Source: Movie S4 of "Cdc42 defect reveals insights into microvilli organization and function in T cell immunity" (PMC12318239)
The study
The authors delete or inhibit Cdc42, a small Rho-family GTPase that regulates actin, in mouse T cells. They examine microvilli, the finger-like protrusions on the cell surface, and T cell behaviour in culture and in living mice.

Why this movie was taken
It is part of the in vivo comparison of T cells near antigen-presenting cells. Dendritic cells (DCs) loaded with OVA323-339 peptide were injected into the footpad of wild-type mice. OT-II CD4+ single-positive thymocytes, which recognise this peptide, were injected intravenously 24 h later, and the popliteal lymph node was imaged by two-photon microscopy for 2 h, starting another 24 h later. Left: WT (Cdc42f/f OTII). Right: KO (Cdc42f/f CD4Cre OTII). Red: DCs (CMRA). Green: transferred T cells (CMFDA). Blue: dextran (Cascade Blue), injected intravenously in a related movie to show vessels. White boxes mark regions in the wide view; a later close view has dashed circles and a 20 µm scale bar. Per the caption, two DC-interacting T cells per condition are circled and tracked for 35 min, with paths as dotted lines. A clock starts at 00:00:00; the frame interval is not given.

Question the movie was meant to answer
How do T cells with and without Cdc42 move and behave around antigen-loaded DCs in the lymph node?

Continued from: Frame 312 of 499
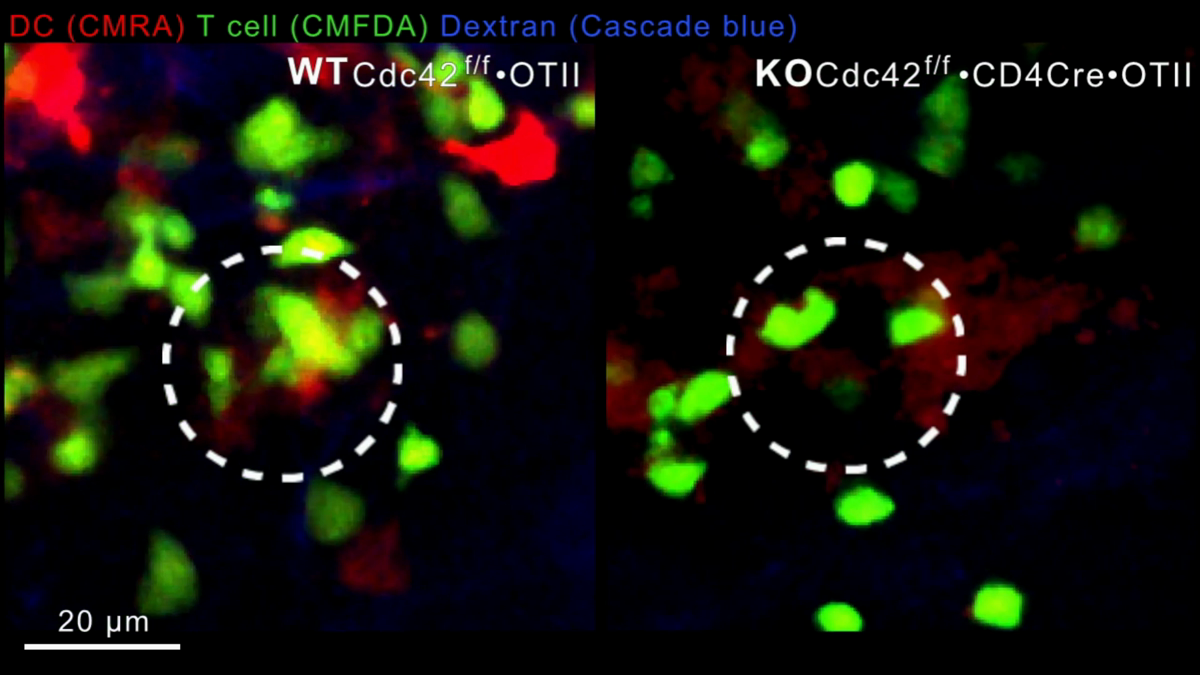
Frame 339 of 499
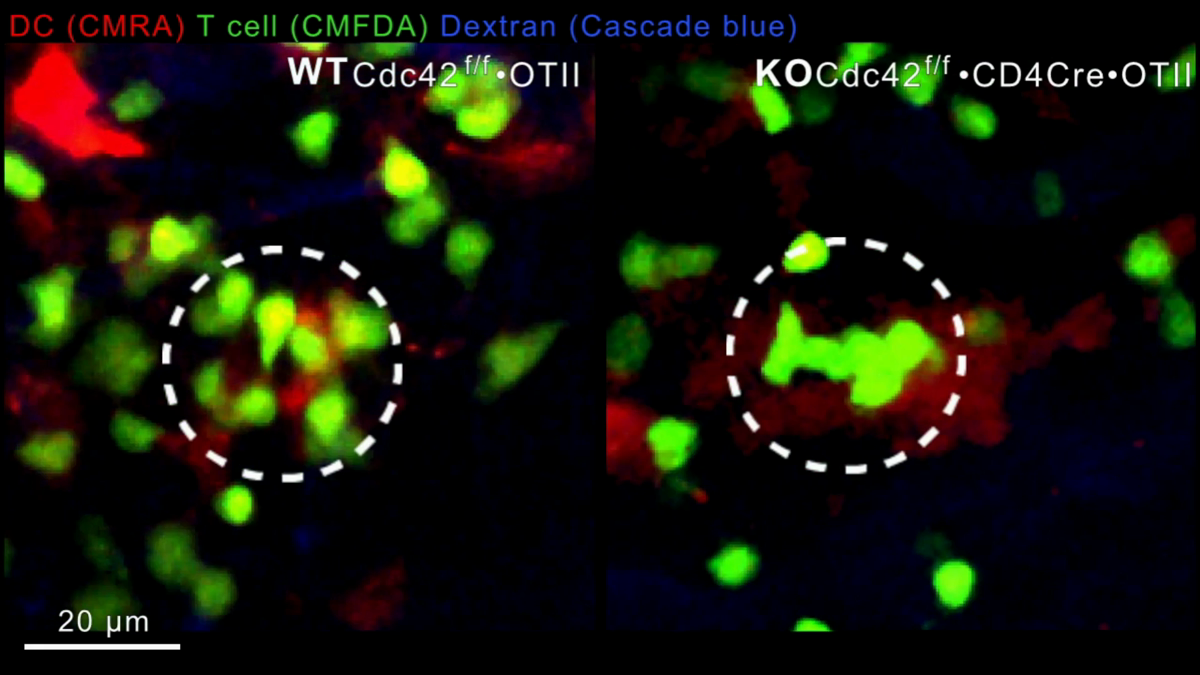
No new T cell behaviour is shown here: both groups stay frozen in their last arrangement, which matches the boxed regions of the wide view at 40:00. The close view then jumps back to its opening at 10:00, with the same tapered WT cell and the same KO clump over its broad DC. The sudden regrouping is therefore a replay, not T cells rushing back together.

The jump puts the start and end of about 30 min next to each other. Cdc42-deficient T cells begin packed in one mass over the DC and end as a few separate cells, whereas WT T cells begin as about eight distinct cells around patchy DC signal and end crowded into one outline. These are the same minutes already seen at low power, when the KO cluster in the box broke up, so they add detail rather than a second example. The KO DC also changes, from a continuous sheet to thinner, gapped signal under the circle's centre, so DC withdrawal or a depth shift may have helped separate the KO cells. One DC per genotype, with partners turning over in between, cannot show that Cdc42 loss weakens adhesion.

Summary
Peptide-loaded DCs display antigen in the lymph node, and OT-II T cells crawl among them, scanning, holding and releasing. From 0:00:00 to 1:04:30, T cells of both genotypes lay among DCs, so Cdc42-deficient cells could still reach the node. A KO cluster formed on a branching DC by 7:30 and split by 24:00, and a smaller group formed there later. Below it, one KO T cell stayed within about 10 µm of its place beside a DC for most of the hour, as stable adhesion would predict. WT cells repeatedly dispersed and regrouped around dim DC signal. DCs extended and retracted processes, changing the surface on offer.

The close view has no running clock, but its cells match the boxed regions from 10:00 to 40:00, about 30 min (the caption says 35). It therefore shows the same KO cluster breaking up, in detail: one packed mass at 10:00 (frame 195), separate cells by 28:00 (frame 276), with partners arriving and leaving. WT cells stayed grouped around their DC and were packed together at 40:00 (frame 312). Frame 339 begins a replay that runs to the end.

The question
Partly answered. T cells with and without Cdc42 crawl, change shape, gather around DCs and exchange partners. In the wide view, KO T cells moved more: the median speed of tracks lasting at least 5 min was about 1.9 µm/min for KO and 1.2 for WT. T cells moved less than 4 µm in 5 min in 48% of KO and 68% of WT measurements. The gap was similar near visible DCs (48% against 75%) and away from them (46% against 64%), so it is not specific to DC contact. Isolated cells and the rate at which the whole T cell pattern changed gave the same order. These speeds are low estimates, because fast and crowded cells are lost in the flattened view.

Cdc42 is not strictly required for motility: one KO cell covered 15–20 µm in about 2 min (frames 239–247). Lasting contacts exist in both genotypes; outside the box, a WT cell appears to hold a dim DC from about 35:00 to 1:04:30. The movie cannot establish a difference in dwell time or say that Cdc42 loss caused the faster movement: there is one field per genotype, crowding and DC density differ, cells overlap in depth, and the paths promised in the caption are not drawn in this file. Microvilli are not resolved.

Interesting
First, KO cells moved faster both near and far from labelled DCs. Weaker general adhesion, rather than weaker antigen recognition, could explain this, although unlabelled DCs may also matter. Moderate confidence in the difference within these two fields, low in the cause. Co-transferring differently dyed WT and KO cells into one node, with peptide-loaded and unloaded DCs, would test it.

Second, a KO T cell closed into a ring around faint DC signal, then reopened (frames 268–276). It may have wrapped a fine DC process, perhaps to enlarge contact or take up membrane. Low confidence, because two overlapping cells could look alike. Mosaic T cell labelling and faster, finer z-stacks would distinguish these, and DC membrane dye would reveal transfer.

Third, DC processes extended and retracted while T cells were nearby (frames 88–194 and 252–312). One long-held KO cell passed from overlapping its DC to the DC's edge as that DC changed shape (frames 175–194). DCs may thus help set contact duration. I am fairly confident of the remodelling, but not of its effect. Imaging DCs with inhibited actin dynamics, or loaded with irrelevant peptide, would test this.

